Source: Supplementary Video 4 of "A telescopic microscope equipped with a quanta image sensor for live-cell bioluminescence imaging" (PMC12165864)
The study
The authors build a bioluminescence microscope (the QIScope) around a low-noise quanta image sensor camera and test it on living cells, including mouse embryonic fibroblasts (MEFs) carrying the luciferase NanoLuc (NLuc) targeted to different parts of the cell.

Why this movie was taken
It is one of the time-lapse recordings used to compare differently targeted NLuc reporters. The MEF stably expresses NLuc fused to CD63, a tetraspanin used as a marker of exosomes and the multivesicular bodies that form them. Light comes from the luciferase reaction (Nano-Glo Vivazine substrate), with no excitation light; the false colours show intensity, from dark (low) to bright yellow (high). Low-contrast display settings are used, suited to the bright signal inside the cell. The movie has been denoised by a neural network. Single panel, one cell; 20 s exposure per frame, 118 frames, printed clock (min:s) 00:00 to 39:00. Scale bar 30 µm.

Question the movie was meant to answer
How is the CD63 reporter signal distributed inside the cell, and does that distribution change over time, and if so how?

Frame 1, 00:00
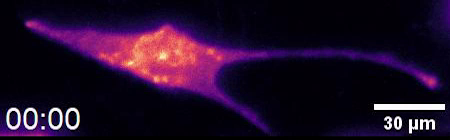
The system is a single fibroblast whose CD63 carries NanoLuc, so light marks where the tagged tetraspanin and substrate meet. In other work, newly made CD63 passes through the ER and Golgi, reaches endosomes directly or by way of the plasma membrane, and is sorted into the internal vesicles of multivesicular bodies. These bodies then either fuse with lysosomes or fuse with the plasma membrane and release exosomes. Microtubule motors carry them between the cell centre and the periphery. The recording asks where this pool sits and whether it shifts over 39 minutes.

At the start the cell is spread and polarised, with a tapering process at one end and two thin processes at the other. CD63 is concentrated in the cell body: a broad haze, a brighter curved rim that probably outlines the nucleus or the membranes around it, and discrete puncta, one over the middle of that region and others near the cell margin and the base of the long process. The puncta are probably endosomes, multivesicular bodies or lysosomes, singly or clustered. The haze may combine ER, plasma membrane and unresolved vesicles, and the body's thickness also adds light. The processes are dim, but the visible tips brighten, suggesting CD63-rich membrane there. Movement cannot yet be judged, and 20 s exposures will blur fast vesicles.

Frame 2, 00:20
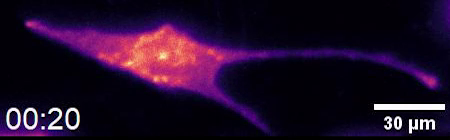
The cell keeps its CD63 pool in place over these 20 seconds. The punctum over the middle of the cell body, the pair near the cell margin and the cluster at the base of the long process all reappear where they were, within about a micrometre, and the process tips stay brighter than their shafts. Small differences in brightness, such as the slightly dimmer punctum at the margin nearest the tapering end, are no larger than expected frame-to-frame flicker.

In other cells, late endosomes and lysosomes on microtubules run at roughly a micrometre per second, so a sustained run would have carried a punctum many micrometres. None of the bright ones did this. They are probably paused, tethered or jiggling locally, or they are clusters whose members move too little to resolve. Faster, dimmer carriers could still be moving unseen, blurred into the haze by the long exposure.

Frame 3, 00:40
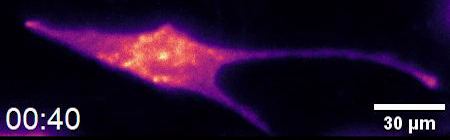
The cell again holds its main CD63 pool in place: the punctum over the middle of the body and the pair near the margin sit where they were, and the tips of the processes stay brighter than their shafts. These compartments have now kept their positions across three successive exposures, which favours slow, tethered or clustered endosomes and multivesicular bodies over carriers caught in a brief pause, though 40 seconds is still short.

The bright punctum on the edge facing the tapering end behaves differently: it has crept about 1.5 µm toward that end since the start. This is far slower than a free motor run, so it is probably pulled against a tether or carried with slowly moving cytoplasm.

The cluster at the base of the long process looks fainter and less distinct. Its vesicles may have spread apart, shifted in depth or left, and no matching spot is yet clear farther along the process. The cell's outline and overall brightness hold steady, so neither substrate supply nor cell shape is visibly altering the CD63 pattern yet.

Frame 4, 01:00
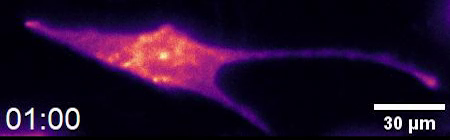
The cell shows no large redistribution of CD63 over these 20 seconds. The punctum over the middle of the body and the pair at the margin have now held position for a full minute. That is easier to explain by tethering, crowding or balanced opposing motors than by a chance pause, although short back-and-forth excursions within one exposure would average out. Along the edge toward the tapering end, the bright punctum has stopped after its slow creep, while the outermost of the three spots there has edged about 1.6 µm toward that end over the minute. Neighbouring compartments therefore move independently, which argues against the whole edge sliding.

The central punctum stands out a little more against a smoother surrounding haze, and the curved rim looks less grainy. Both are within flicker and do not show CD63 moving into that compartment. The cluster at the base of the long process remains indistinct; its outer member lies about a micrometre farther toward the process than at the start, too small a step at this contrast to show export toward the tip.

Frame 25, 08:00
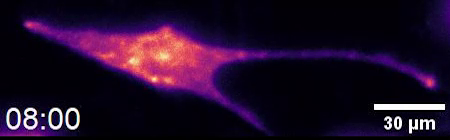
The cell has sent CD63 compartments out of its body into the long process while keeping most of the pool in the cell body. From about four minutes on, two beads leave the base of that process and move away from the body, each covering several micrometres at roughly 2 to 3 µm per minute. They now stand in the first stretch of the process, about 9 µm apart. They are probably endosomes or multivesicular bodies on microtubules. In other cells a free motor run is many times faster, so they probably moved in short steps with pauses, and they are still far from the tip.

Within the body, a bright focus has built up between the central punctum and the margin. It begins to appear at about four minutes, a few micrometres inward of the nearest edge spot, and becomes dominant as that spot fades after six minutes, which suggests merging or clustering although fusion itself is unresolved. The other spots toward the tapering end remain. The central focus is broader, and the marginal pair has separated slightly, from about 4 to 5 µm.

CD63 at the long process's tip looks more compact, perhaps from membrane gathering. Cell shape is otherwise nearly unchanged, and nothing here shows exosome release.

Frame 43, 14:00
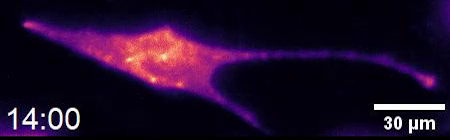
The cell moves individual CD63 compartments along its lower margin in opposite directions while others stay put. The gap between the marginal pair has grown from about 5 to 11 µm, because the member nearer the short process stretched out and then, from about 9:30, shifted toward that process. It moves at about 1 to 1.5 µm per minute, while its partner stays within about a micrometre. From about 11:40 another compartment sets out along the same margin the other way, covering 5 to 6 µm toward the tapering end. In other cells, free motor runs are tens of times faster. These compartments are therefore probably making short runs with many pauses, or pulling against tethers; the opposite directions argue against a single cytoplasmic flow carrying both.

The two beads in the long process advance no more than about 2 µm, so their outward movement has largely paused. The central focus and the inner one hold position but are smaller or dimmer, perhaps because vesicles have dispersed or shifted in depth. A dimmer oval now stands out beneath the central focus, perhaps part of the nucleus. The short process has dimmed and thinned at its far end behind a slight swelling, which may mean it is starting to retract. The CD63 pool otherwise stays in the cell body, with no visible release.

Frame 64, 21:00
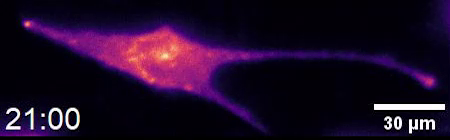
The cell concentrates CD63 in two kinds of place, a perinuclear focus and the tapering tip, while single compartments still travel outward along its margin. The central focus has stayed within about a micrometre for 21 minutes and is now clearly the strongest in the body. The inner focus and the fixed member of the marginal pair have faded into a curved band around the dimmer oval. General dimming from substrate loss would not sharpen one focus, so vesicles have probably moved, dispersed or shifted in depth. The central focus may sit at the microtubule-organising centre, since dynein moves late endosomes toward the perinuclear region in other cells (PMC7737607).

The mobile marginal compartment pauses from about 15:00 to 18:00, then moves again toward the short process, covering about 4 µm, roughly 1 µm or more of it in the last minute. The compartment heading the other way has gone about 8 µm farther toward the tapering end, also with a pause. Both fit bursts separated by rests. The remaining spots on that side have nearly faded.

From about 18:20, CD63 condenses into a bright point 1 to 2 µm wide at the tapering tip. The travelling compartment was still more than 20 µm away, so it did not supply it; local membrane gathering or unresolved small carriers are more likely. The short process has lost its swelling and its far end has drawn back no further.

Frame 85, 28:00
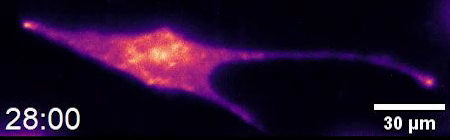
The cell keeps CD63 gathered around and over the nuclear region, but the gathering has become broader. The single sharp central focus has become, since about 23:00, a wider cluster with more than twice its area, centred about 2 µm closer to the tapering end. The cluster is present throughout the last minute, so this is more than flicker. Vesicles have probably joined it while others spread slightly. It could still surround the microtubule-organising centre, but a fixed anchor point is now less likely. The dimmer oval is harder to see, perhaps because CD63-bearing compartments now overlap it.

Both marginal travellers have stopped. The compartment near the short process has sat within about a micrometre of one place since shortly after 21:00, and the one heading toward the tapering end has halted well short of the tip. Such long rests after slow bursts suggest capture or tethering at the margin. In the long process the bead nearer the body has kept its place since about 14:00, and a second one has been distinct a few micrometres beyond it since about 24:00, though its direction of arrival is unclear.

CD63 at the tapering tip has brightened further and remains a point, so accumulation there continues. The far end of the short process has dimmed by another 2 to 3 µm, consistent with slow retraction. The rest of the outline is almost unchanged, and no release is visible.

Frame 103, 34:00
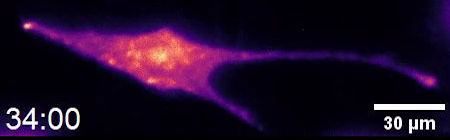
The cell keeps its main CD63 pool over the nuclear region, while one compartment runs outward along its margin. A punctum near the edge toward the tapering end travels about 5 µm toward that end between about 32:20 and 33:40, at roughly 3 to 4 µm per minute. It then stops and sharpens in the last 40 seconds. This is the fastest clear movement of a marginal compartment so far, and it fits a short motor-driven burst followed by capture or tethering, though still far slower on average than an uninterrupted run in other cells.

The central cluster is rounder, still broad, and within about a micrometre of its earlier centre. That fits a lasting perinuclear gathering site rather than continued inward transport. The fixed member of the marginal pair has brightened again in place, probably as vesicles clustered there or came into focus. The mobile marginal compartment has faded to a faint spot that is still parked where it stopped.

In the long process the inner bead stays put while the outer one becomes diffuse and appears to shift 3 to 4 µm outward, so some slow transport toward that tip probably continues. CD63 at the long process's tip is more spread out, while the tapering tip stays compact and bright. Neither change shows secretion.

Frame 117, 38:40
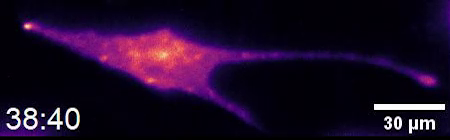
The cell keeps its main CD63 pool over the nuclear region, while compartments near the edge move only locally. The punctum near the margin toward the tapering end rests for about two minutes, then between about 36:00 and 37:40 moves 3 to 4 µm closer to that end, and has since stayed put. A second burst in the same direction after a rest suggests short motor-driven runs separated by pauses or tethering. The focus on the margin near the nuclear region holds its place but weakens, and the band beside it has faded, probably as neighbouring vesicles dispersed or shifted in depth.

The central cluster has narrowed to a smaller focus about a micrometre back toward its original place, supporting a lasting gathering site whose members spread and pack; the cell's slight overall dimming exaggerates the narrowing and is not evidence of CD63 loss. The mobile compartment still sits, faintly, where it stopped near the short process. In the long process the inner bead is unmoved and the outer one lies a little farther out. Both CD63-rich tips persist. Over nearly 39 minutes, the distribution is stable cell-wide but dynamic locally, with no secretion shown.

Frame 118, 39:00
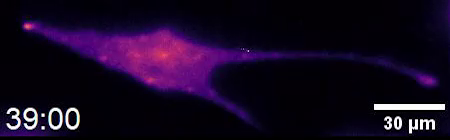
The cell keeps its CD63 arrangement unchanged over the final 20 seconds, even though its displayed light drops abruptly by about a quarter. The central focus, the weaker perinuclear patch beside it, the dimmer oval, the focus on the margin and the faint spot near the base of the short process all keep their places within about a micrometre, and both tips remain brighter than their shafts.

The cell body, processes and tips dim in nearly the same proportion, and so do the neighbouring cells at the edge of the view and the background. This is therefore not vesicle transport, lysosomal breakdown or exosome release, which would change particular compartments of one cell. NanoLuc needs no ATP, so an energy failure would not directly explain it, and substrate depletion would be gradual, like the slight fading of the previous minutes. An end-of-recording effect, such as a shortened or differently processed last exposure, is the likeliest cause. The isolated specks beside the long process look like detector events, not released vesicles.

Across 39 minutes, the cell therefore holds a lasting CD63 pool around and over the nuclear region while individual compartments cluster, disperse and make slow, intermittent trips along the margin and into the long process.

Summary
The fibroblast distributes CD63 among endosomes, multivesicular bodies and other membranes. In other cells, microtubule motors position these compartments, which then fuse with lysosomes or the plasma membrane. Here NanoLuc light follows tagged CD63 and substrate, without separating these compartments.

From 00:00 to 01:00 the main puncta held position, probably tethered or paused, apart from slow creep at the edge. By 08:00 two beads had left the base of the long process and moved several micrometres out along it, and a new inner focus had formed as an edge spot faded. From about 9:30 one marginal compartment moved toward the short process; it had gone 6 to 7 µm by 14:00 and another 4 µm by 21:00, then parked there, fading. Between about 11:00 and 22:00 another travelled about 14 µm toward the tapering end and stopped; a third moved the same way after 32:00. The central focus stood out most at 21:00, broadened into a cluster by 28:00 and narrowed again only near the end. From about 18:20 the tapering tip became a compact, bright CD63 site. The edge between the two long-side processes drew back steadily by about 3 µm, about half of it by 14:00, and the far end of the short process dimmed, but the cell stayed polarised. At 39:00 the cell, its neighbours and the background dimmed together, an end-of-recording effect.

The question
CD63 lies mainly in the cell body as haze plus puncta around and over the nuclear region, with further puncta near the margin and a brighter pool at the visible process tips (00:00). The cell-wide pattern persists, but its local parts change: compartments move outward along the margin and into the long process at about 1 to 4 µm per minute with long rests, the central focus broadens and narrows, edge puncta fade and return, and one tip gains CD63. The frames do not settle the mechanism, because 20 s exposures and lack of depth hide fast carriers, fusion and release.

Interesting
CD63 condensed at the tapering tip after about 18:20 and remained prominent at 39:00 despite the general dimming. The visible compartment heading that way was still more than 20 µm distant and never arrived, so local gathering of tetraspanin-rich membrane, or delivery by unresolved carriers, is more likely. I am confident of the accumulation, unsure of its cause. pH-sensitive CD63 with a plasma-membrane marker would separate surface from vesicular CD63 and test for fusion.

The perinuclear gathering site lasted throughout but shifted 2 to 3 µm by about 31:00. Dynein may gather compartments around the microtubule-organising centre without fixing each one. The persistence is clear, the mechanism a guess. Imaging with centrosome and nuclear markers, with and without dynein inhibition, would test it.

Marginal compartments moved in opposite directions, and one moved toward the short process while the nearby edge drew back the other way, so carriage by a single flow or by that edge is unlikely. Short motor runs against tethers are plausible. Faster imaging with labelled microtubules and brief nocodazole treatment would test this.

